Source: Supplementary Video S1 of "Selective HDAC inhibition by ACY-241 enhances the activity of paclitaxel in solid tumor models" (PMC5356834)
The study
The authors treat human solid tumour cell lines and mouse xenografts with ACY-241, an inhibitor selective for the deacetylase HDAC6, with the microtubule-stabilising drug paclitaxel, or with both, and examine growth, the cell cycle, mitosis and viability.

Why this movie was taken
It is the live-imaging part of the work on mitosis. TOV-21G human ovarian cancer cells were given ACY-241 (2 µM) plus paclitaxel (5 nM). Right panel: fluorescence of the DNA dye Hoechst 33342 (blue). Left panel: the matched transmitted-light view of the same field (called phase-contrast in the legend), showing cell shape. The printed clock is time after drug treatment (h:min:s) and runs from 19:46:32 to 43:42:29 here. Images were acquired every 2 min over 48 h according to the legend; the clock and about 360 distinct frames suggest about 4 min per distinct frame in this file. No scale bar; no untreated cells are shown.

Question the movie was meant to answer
How do individual cells behave under the combined treatment, in division and afterwards, and what becomes of them?

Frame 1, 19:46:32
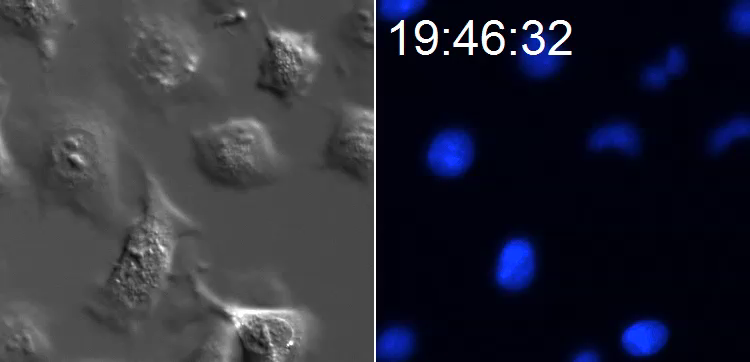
These TOV-21G ovarian cancer cells rely on microtubules both to support their spread shape and to build the spindle that divides their chromosomes. Normally a cell rounds up, condenses its chromosomes and attaches them to a bipolar spindle. The spindle checkpoint delays anaphase until kinetochores are attached, and the cell then cleaves into two. Paclitaxel binds β-tubulin and damps microtubule dynamics; in other cells, low nanomolar doses often produce multipolar spindles and missegregation rather than lasting arrest. ACY-241 blocks HDAC6, which removes acetyl groups from α-tubulin and other substrates. The movie probes whether cells under both drugs can enter mitosis, divide and survive.

Nearly 20 h into treatment, the cells in view are alive-looking and in interphase: they remain spread and attached, some with tapered processes, and Hoechst shows no condensed chromosomes. The elongated central cell has a single, smooth oval nucleus, so its chromatin is still decondensed. Other nuclei are misshapen: one is crescent-shaped, and the compact, granular cell near the top has DNA in two lobes or two small nuclei. These probably record faulty divisions before this frame, but without untreated cells they could be the line's baseline irregularity.

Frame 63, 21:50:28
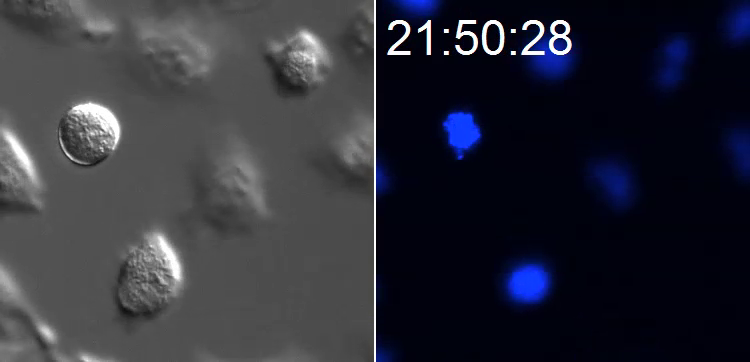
The cell with the round nucleus at the left has entered mitosis and is held before anaphase. It was still spread at 20:06, then rounded up and condensed its chromosomes within about 20 min. Entry is therefore fast, but exit is not: at least 84 min later it is still round, with one undivided chromosome mass. Many human lines reach anaphase in roughly 30-60 min. The chromosomes are three-armed as early as 20:30-20:42 and again at 21:34-21:42, with a few lying apart and a small piece at the edge now. A plate seen end-on could look star-like, but the repeated three-armed form suggests a spindle with more than two poles, as low paclitaxel produces in other cells [PMC10602348]; the spindle is unlabelled. Poor kinetochore attachment on such a spindle probably keeps the checkpoint active; ACY-241's share cannot be separated here.

The central cell has just pulled in its processes, and its nucleus looks rounder and brighter. It is probably approaching mitosis, although no separate chromosomes are visible yet. Neighbours remain in interphase, and one migrated through the field, so motility persists. Their dimmer nuclei mostly reflect focus.

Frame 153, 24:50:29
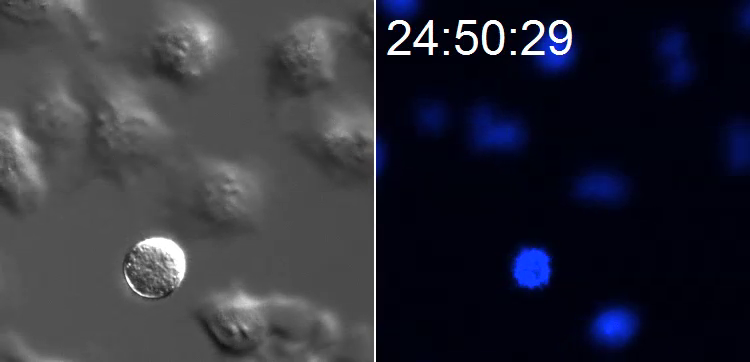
The mitotic cell at the left has escaped its delay by dividing three ways. It held one chromosome mass until 22:54, but by 22:58, roughly 2.5 h after rounding, the chromosomes part into three sets, one larger than the other two. Anaphase therefore ran in three directions, almost certainly on a tripolar spindle, although the spindle is unlabelled. By 23:06 furrows divide the body into three lobes. Cytokinesis then partly fails: from 23:14 the largest set and one smaller set join in a chain as their lobes merge, and by 23:30 only two daughters remain, one with a single small DNA mass and one with two sets. In MCF10A cells, tripolar anaphases also often end as two daughters in this way [PMC10602348]. Both daughters re-spread within about half an hour, the larger with a lobed nucleus. Both are probably aneuploid, yet alive so far.

The central cell entered mitosis by 21:58 and remains round and undivided nearly 3 h later. Its chromosomes shift between lobed, ring-like and plate-like arrangements. At 24:06 a plate lies between two separate clusters, and one cluster still lies apart at 24:18, so spindle forces keep moving chromosomes without achieving stable alignment.

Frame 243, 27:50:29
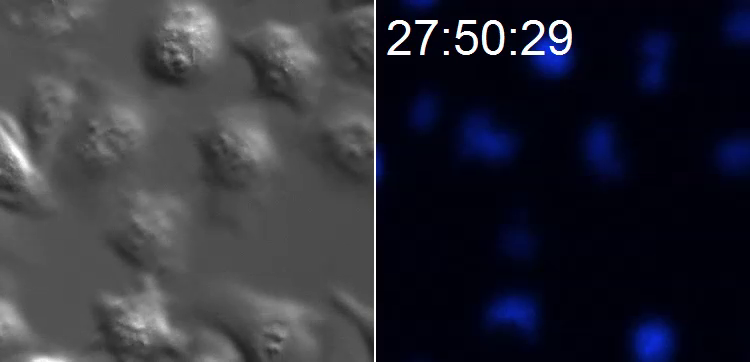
The central cell has now divided too, about 4 h after its chromosomes condensed, and just as unevenly. At 25:18-25:38 most chromosomes form an edge-on plate with small clusters stranded on both sides, as when chromosomes near the poles fail to congress; the plate then turns back into a ragged, notched disc. The mass begins to pull apart at 26:02, and by 26:10 the body has cleaved into three lobes. The middle lobe holds most of the DNA, a faint streak reaches the upper one and a small fragment trails into the lower one. By 26:38 DNA spans both lower lobes as they merge, so one furrow of a probably tripolar cleavage regressed, although a large bleb could look similar. By 26:50 two bodies remain, joined by a thin bridge that is visible until about 27:18.

Both daughters re-spread within about another hour. The lower formed a crescent-shaped nucleus; the upper has a small, very dim one, probably with much less DNA, though decondensation and focus also dim it. This supports the idea that the neighbours' misshapen nuclei arise from faulty mitoses. Both daughters of the first division remain attached nearby, so missegregation has not killed them within about 4.5 h. From 26:42 to 27:10 another rounded cell with compact DNA comes partly into view at the field's edge, but too little of it is seen to call it mitotic.

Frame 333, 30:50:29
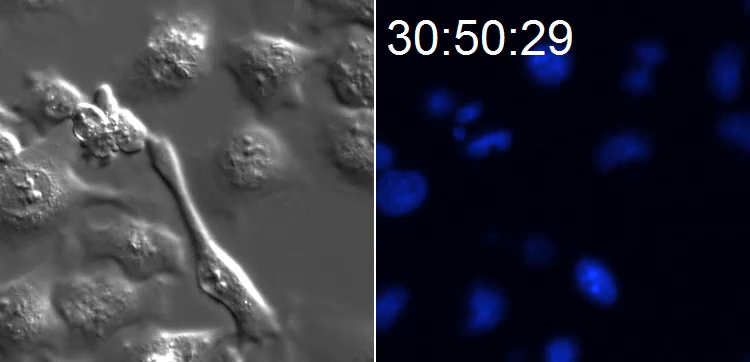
One daughter of the first, three-way division is now dying, about 7.5 h after that division. This is the daughter that kept two chromosome sets, and its DNA has stayed in two lobes or nuclei within one body. It was still spread at 30:18, begins to contract and bleb at about 30:30-30:34, and by 30:50 is a cluster of large blebs, its DNA in compact, sharp-edged pieces. Apoptosis is most likely, with actomyosin contraction driving the blebs and chromatin collapsing. A second mitosis so soon is less likely, though these first 20 min of contraction cannot exclude it. Its small-nucleus sister also looks rounder, but its fate is unclear.

Death is not uniform. Both of the central cell's daughters remain spread. The upper one's nucleus stays very dim even in sharper focus, strengthening the case for little DNA. A cell with a regular oval nucleus migrates through, and its long process reaches the dying cell just as contraction starts; that contact need not be the cause of death. A large flat cell with an oval nucleus also spreads in beneath the sisters.

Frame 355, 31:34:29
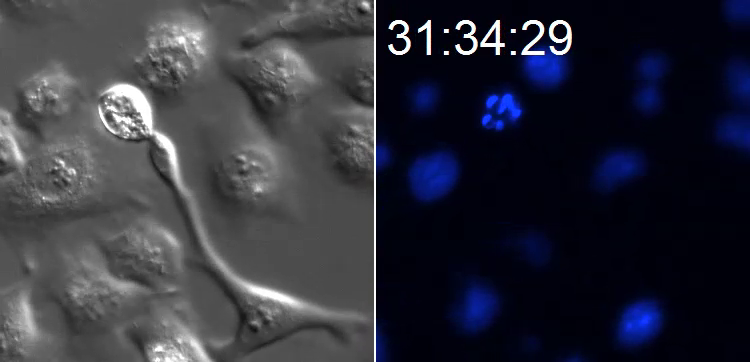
The dying daughter of the first faulty division completes nuclear fragmentation, which settles the earlier doubt in favour of apoptosis over a second mitosis. Its few DNA masses become about four rounded pieces by 31:06, some look hollow at 31:22, and by 31:34 they are several compact, bright beads. In other apoptotic cells, chromatin condenses against the nuclear envelope before breaking up, driven by caspases and the nucleases they activate; that probably applies here, though no caspase is labelled. Violent blebbing lasts until about 31:14, then subsides as the body becomes a smooth, swollen sphere, perhaps as actomyosin contraction fails. Small vesicles at its edge around 31:22 could be shed apoptotic bodies or last blebs.

The small-nucleus sister recovers: it rounded up by 31:06-31:14, joined to the dying cell by a thin thread, then flattened again once the thread was no longer visible. Sisters of one faulty division have thus diverged. The migrating cell still touches the corpse yet keeps an intact oval nucleus and extends a new process, and the central cell's daughters remain attached.

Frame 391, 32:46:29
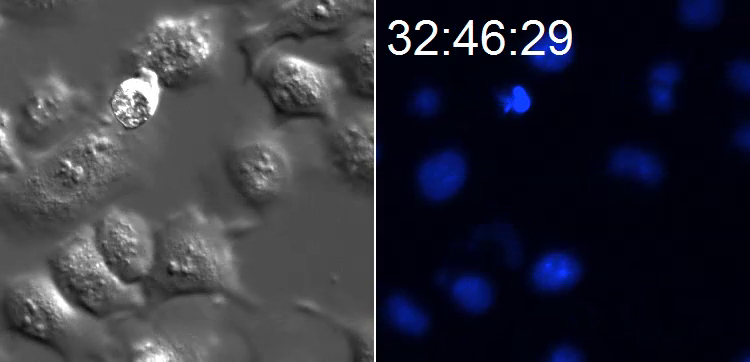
The apoptotic daughter is now condensing rather than breaking up further: between 31:34 and 31:58 its scattered chromatin beads draw together, and by 32:46 most lie in one dense clump with a few small pieces beside it. The body shrinks modestly, probably through water and ion loss, and pieces pack closer, though they may also overlap in projection. From about 32:10 it sheds a small round body without clear Hoechst signal, probably an apoptotic body. This settles on the margin of the flat neighbour below by 32:30, flattens against it by 32:42, and by 32:46 only fine granules remain there. That sequence suggests uptake, or bursting and spreading on the surface. The corpse itself is not engulfed; it abuts a granular cell with a single large nucleus above it.

The migrating cell let go of the corpse by 31:46, withdrew its long process, turned, and spread broadly against the central cell's daughters by 32:46. Its oval nucleus stays intact, so contact with the dying cell has not killed it, and its cytoskeleton still supports repolarisation under both drugs.

Both central daughters survive. The upper one's faint nucleus now appears as a thin arc, so "small" was too simple: it is misshapen, and its dimness may partly reflect thinness.

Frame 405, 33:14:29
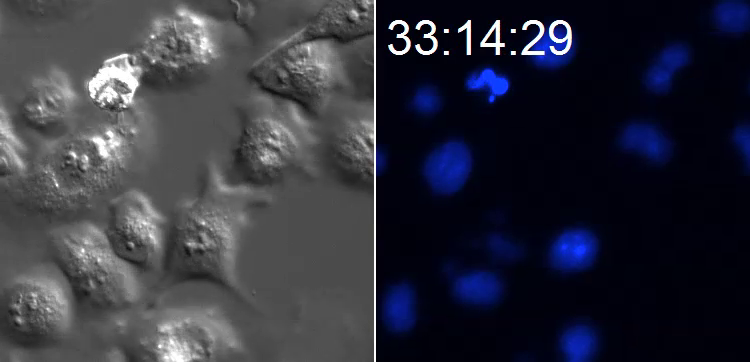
The apoptotic corpse moves from smooth swelling to collapse: by 33:14 its outline is angular and wrinkled, probably because it is losing water and its membrane and cortex are failing. Its chromatin stays in one compact clump until 33:10, then lies as a beaded row four minutes later. Such a fast change suggests the pieces shifted or the corpse turned over, so the earlier "clump" was probably separate fragments overlapping rather than fusing. Bright vesicles without clear Hoechst signal accumulate at the near margin of the flat neighbour from 32:50 onwards, where the shed body had settled, and by 33:10-33:14 thin strands run from the corpse to that margin. The flat cell is probably gathering in shed, DNA-free apoptotic bodies; cancer cells are known to engulf other cells [PMC6695441]. Bodies merely stuck to its surface remain possible.

The upper central daughter stays attached, but its faint nuclear arc now appears as a diffuse patch plus a separate small spot, suggesting a lobed nucleus or a micronucleus. The migrating cell separates from it and extends a process toward the cell with the crescent nucleus, so its motility persists. No cell in view enters mitosis.

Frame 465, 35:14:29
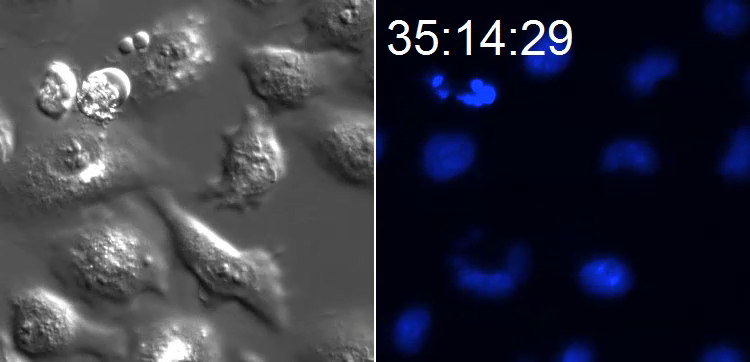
Both outcomes of faulty division now play out. The small-nucleus sister of the first apoptotic daughter also dies, so its earlier recovery was only temporary. It contracts from about 34:14, blebs from 34:22, and by 35:14 is a shrunken, refractile body with its DNA in a few compact, bright pieces. This is probably apoptosis too, beginning about 11 h after the division and 3.5-4 h after its sister's. Loss of essential genes through aneuploidy or continuing drug stress could explain the delay.

The central cell's daughters instead appear to merge. They were separate bodies at 33:14, but by 33:34 share one outline, which persists, with their DNA forming an uneven, cup-shaped array. Abscission probably never finished and the bridge reopened some 7 h after cleavage, making one cell with several nuclei or lobes; close overlap is less likely.

The older corpse develops a smooth, DNA-free blister, probably from failing membrane-cortex attachment, and two Hoechst-negative vesicles lie beside it. The flat neighbour carries its bright vesicles from its margin to beside its nucleus by about 35:06, as cells transport phagosomes, which strengthens the case that it has taken up apoptotic debris. The migrating cell keeps its intact nucleus.

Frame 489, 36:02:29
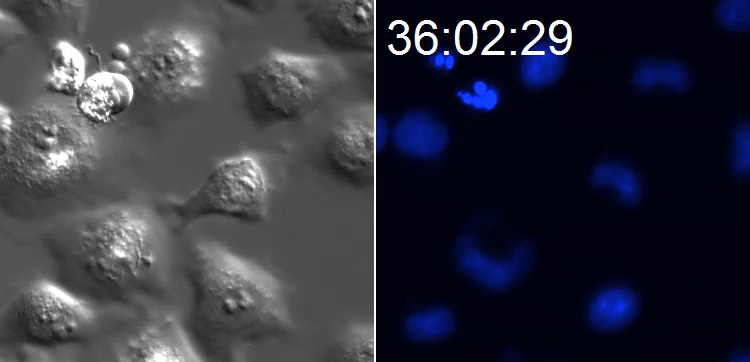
The merged central cell stays alive as one cell. It keeps a single, spread outline, which strengthens the case for failed abscission over overlap. Its DNA remains a horseshoe of dim lobes that shifts slightly, with a faint patch at the open end, probably a micronucleus or thin lobe. The DNA-free centre may hold clustered centrosomes and Golgi, with microtubules or actin holding the lobes around them, but neither is labelled.

Surviving neighbours still remodel their cytoskeletons. The migrating cell keeps its long tail until about 35:46, then withdraws it within roughly 8-16 min and broadens, as expected when rear adhesions release and actomyosin contracts. The cell with the crescent nucleus changes from several short protrusions to one tapered process directed toward the merged cell, so a misshapen nucleus does not prevent polarisation.

The newer corpse drifts from the older one and returns, probably passively on weak adhesion. Its DNA stays in compact pieces, and neither corpse is visibly engulfed. No cell enters mitosis.

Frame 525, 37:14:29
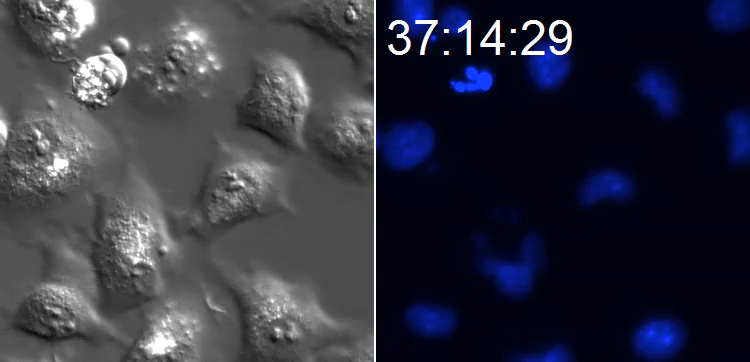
The merged central cell stays alive and actively reshapes its cortex. Thin sheets extend and withdraw on several sides within about 12 min, and by 37:14 the cell has narrowed and elongated, probably through local actin assembly and contraction. Its DNA shifts from a horseshoe to a V of dim lobes, with faint separate patches at the open end. This favours several nuclei or micronuclei carried by the moving cytoplasm, although focus also changes.

Neighbours show that rounding alone does not mean mitosis. The upper cell with a two-lobed nucleus contracts around 36:38-37:02, leaving a tapered tail, then partly flattens without chromatin condensation. The cell with the crescent nucleus withdraws its long process by 36:26, puts out short protrusions, then broadens.

The older corpse keeps compact DNA fragments and its blister. The newer one moves toward the upper-left cell, reappears beside the older corpse at 37:02, and is no longer distinct by 37:14. Displacement or overlap could explain this; engulfment is unproven.

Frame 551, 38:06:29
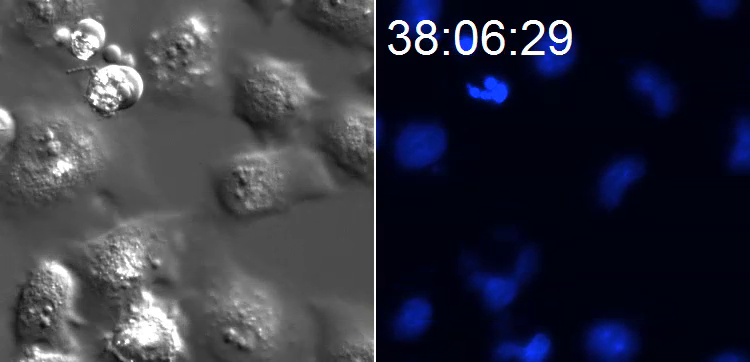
The merged central cell stays alive and turns from elongation to broad spreading. It shortens by 37:38, then extends a thin sheet away from a granular neighbour that moves up against it by 37:46. Fine strands between the two are probably retraction fibres or contact folds. The merged cell's DNA remains a V of dim lobes with faint separate patches, so moving and reshaping have not consolidated its nuclei. The arriving neighbour also has an uneven, two-lobed nucleus, but its origin was not seen.

The cell with the crescent nucleus reverses polarity: it withdraws its process from the merged cell by about 37:46, then extends one on its opposite side as its nucleus turns. The two-lobed upper cell rounds up briefly around 37:30-37:38 and re-spreads without chromatin condensation, again a cortical contraction rather than mitosis.

The newer corpse reappears as a separate body by 37:46, so its earlier disappearance was probably overlap with the upper-left cell, not engulfment. The older corpse keeps its compact DNA fragments and blister.

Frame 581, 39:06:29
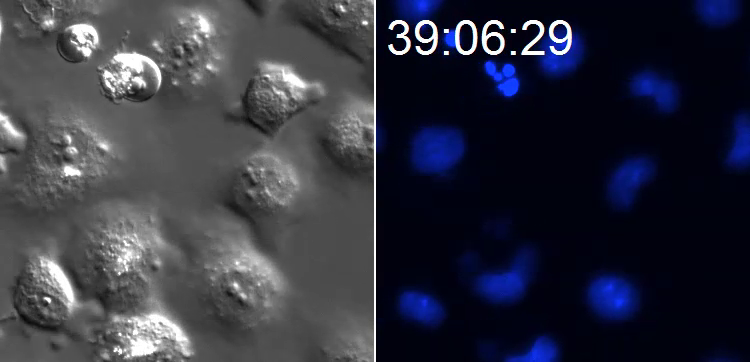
The survivors keep remodelling their cytoskeletons while the corpses stay inert, and no cell enters mitosis. The older corpse slowly turns: its rounded DNA fragments swing about together and largely keep their arrangement, so they are probably held within one body. This supports the earlier idea that reorientation changed how they overlapped. Its DNA-free blister persists. The newer corpse loses the small bodies around it and rounds into a sphere with compact DNA; they may have detached or moved out of view, and engulfment is not shown.

The merged cell stays spread, and its DNA again forms an uneven horseshoe with faint patches. The flat neighbour beneath the corpses keeps its bright vesicles beside its nucleus, and a faint Hoechst spot lies with them, so the spot may be ingested debris holding a little DNA or dye rather than a micronucleus; the cell remains attached. In the upper two-lobed cell, the lobes look almost separate at 38:34 and closer later, consistent with two nuclei or a deep constriction. It contracts by 38:58, leaving short processes, without chromatin condensation. The cell with the crescent nucleus also retracts its process.

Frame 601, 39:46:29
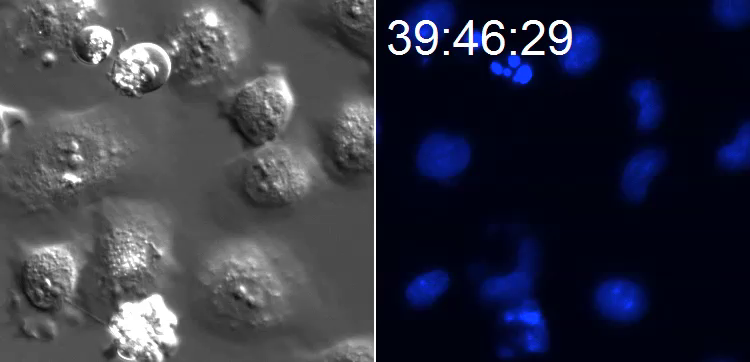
The granular neighbour below the merged cell is now dying, the third death in view and again probably apoptosis. It was still spread at 39:14, contracted by 39:22 and was covered in large blebs by 39:26-39:30, as expected when actomyosin squeezes a cortex losing its grip on the membrane. Its nucleus first compacts into a bar, then by 39:46 breaks into several uneven bright pieces. The bar briefly resembles a metaphase plate, but vigorous blebbing and scattered fragments without cleavage argue against division. This cell apparently died from interphase, already carrying a two-lobed nucleus, which fits delayed death after an earlier faulty mitosis, though that mitosis was not seen.

The merged cell abuts the dying one yet stays spread and extends a broad sheet on its far side, its nuclear lobes still dim. A thin strand links the left-hand neighbour to the dying cell, probably a retraction fibre. The two-lobed upper cell moves up against the cell with the crescent nucleus, and both remain intact.

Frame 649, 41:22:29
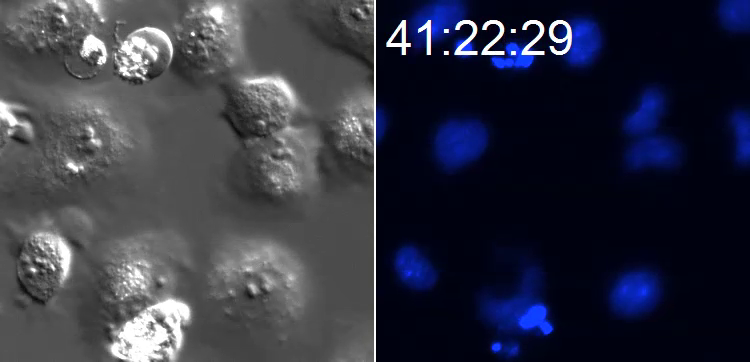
The third dying cell finishes its collapse, which confirms apoptosis over division. At 40:02 it still has large blebs and its DNA lies in several rounded beads. By 40:18 the blebs have given way to a shrunken, angular body, with most chromatin in one dense, lobed clump and a few small pieces apart. That arrangement then barely changes, so the active phase lasted roughly an hour from first contraction.

The newer corpse swells on one side by 40:34 into a thin-walled, clear blister, its granular contents drawn to the other. This resembles the older corpse's blister and is probably late membrane failure, with water entering beneath a membrane detached from its cortex.

The merged cell survives against the fresh corpse, its nuclear lobes dim and uncondensed. The left-hand neighbour loses its strand to the corpse, elongates, protrudes and rounds up again while its nucleus turns. A bright band across that nucleus at 40:02 is transient, probably a fold from squeezing rather than mitotic condensation. The crescent nucleus also rotates as its cell stays pressed against the two-lobed one.

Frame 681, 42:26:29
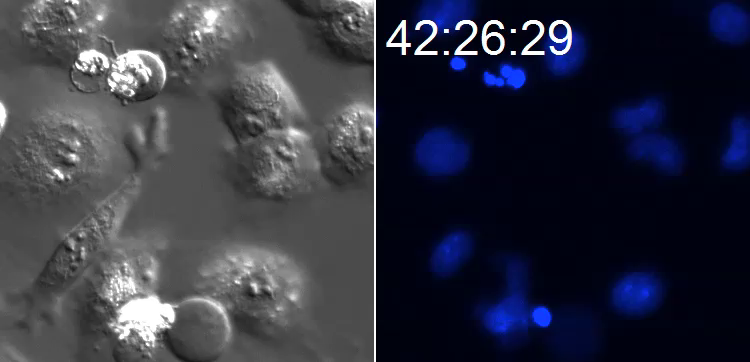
The third apoptotic cell passes into late membrane failure. It is still compact and granular at 41:54, shows a small clear blister by 42:02, and by 42:10 its membrane has lifted into a wide, clear dome over one side. By 42:26 this is a sphere about as wide as the corpse. Swelling thus starts nearly 3 h after its first contraction and takes less than half an hour, and it resembles the older corpses' blisters. Probably ATP-driven ion pumping has failed, so water enters and lifts membrane off the cortex. A very faint Hoechst haze fills the bubble, perhaps leaked DNA or dye. Its lobed chromatin clump becomes one dense bead by 42:18, through compaction or turning; the small fragments are no longer distinct.

The left-hand neighbour switches from rounded to polarised. It elongates by 41:46, then sends out a long process with a lobed, ruffling tip and keeps a shorter tail, while its nucleus becomes oval along the same axis. It can therefore still polarise after 42 h in drug. The merged cell remains attached beside the corpse, its main lobes dim, and no cell enters mitosis.

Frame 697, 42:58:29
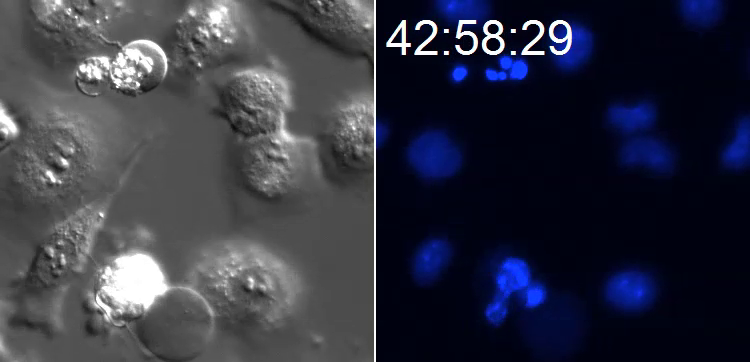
The merged central cell has survived nearly 17 h since its faulty division, but now abruptly begins to die, the fourth death in view. It is still spread at 42:42, with dim nuclear lobes, although a small bright vesicle or bleb sits at its edge from 42:34. It starts to contract at 42:46, and by 42:50 has torn free of most of its attachments and become a refractile, blebbing body, as expected when actomyosin overpowers failing adhesions. Its DNA draws together and brightens, and by 42:58 forms a rounded mass joined to a smaller piece, with an uneven, partly hollow texture. Mitotic entry can't yet be excluded, and rounding alone stacks DNA, but such sudden blebbing matches the earlier apoptoses. Merging thus probably delayed death rather than preventing it, at best; influence from the adjacent corpse is possible but untested.

The dense bead beside it belongs to the adjacent third corpse, whose bubble persists. The left-hand neighbour loses its lobed leading tip, its process thinning to a thread as its body broadens, so its polarisation was short-lived; its nucleus stays intact.

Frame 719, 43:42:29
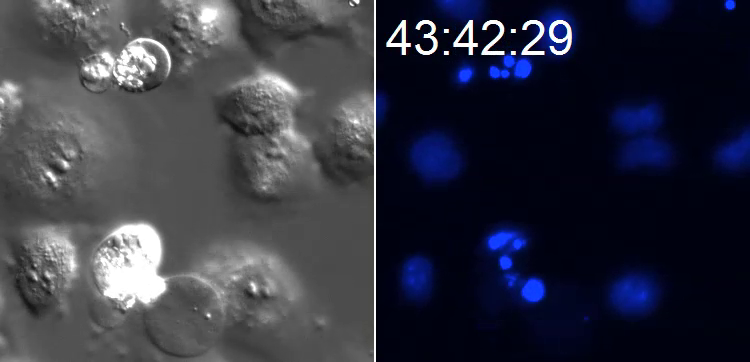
The merged central cell completes nuclear fragmentation, which rules out the mitotic entry left open earlier and makes apoptosis the clear reading. Its hollow-looking DNA breaks into beads by 43:06, strings out into a chain by 43:14, and by 43:30 lies in a few dense pieces that then barely change. Blebbing gives way to a smooth, swollen dome within about 8-16 min, as in the first apoptosis, probably as cortical contraction fails.

The adjacent third corpse's bubble loses contrast and about half of its Hoechst haze, so its membrane is probably becoming leaky, while its chromatin bead grows larger and rounder. The left-hand neighbour withdraws its thin process by 43:06 and rounds up by 43:14, its nucleus intact.

By the film's end, neither of the two mitoses followed here has left a surviving descendant: the daughters of the first died separately, those of the second after merging. Other cells survive, some with misshapen nuclei. Without untreated or single-drug cells, each drug's share remains unknown.

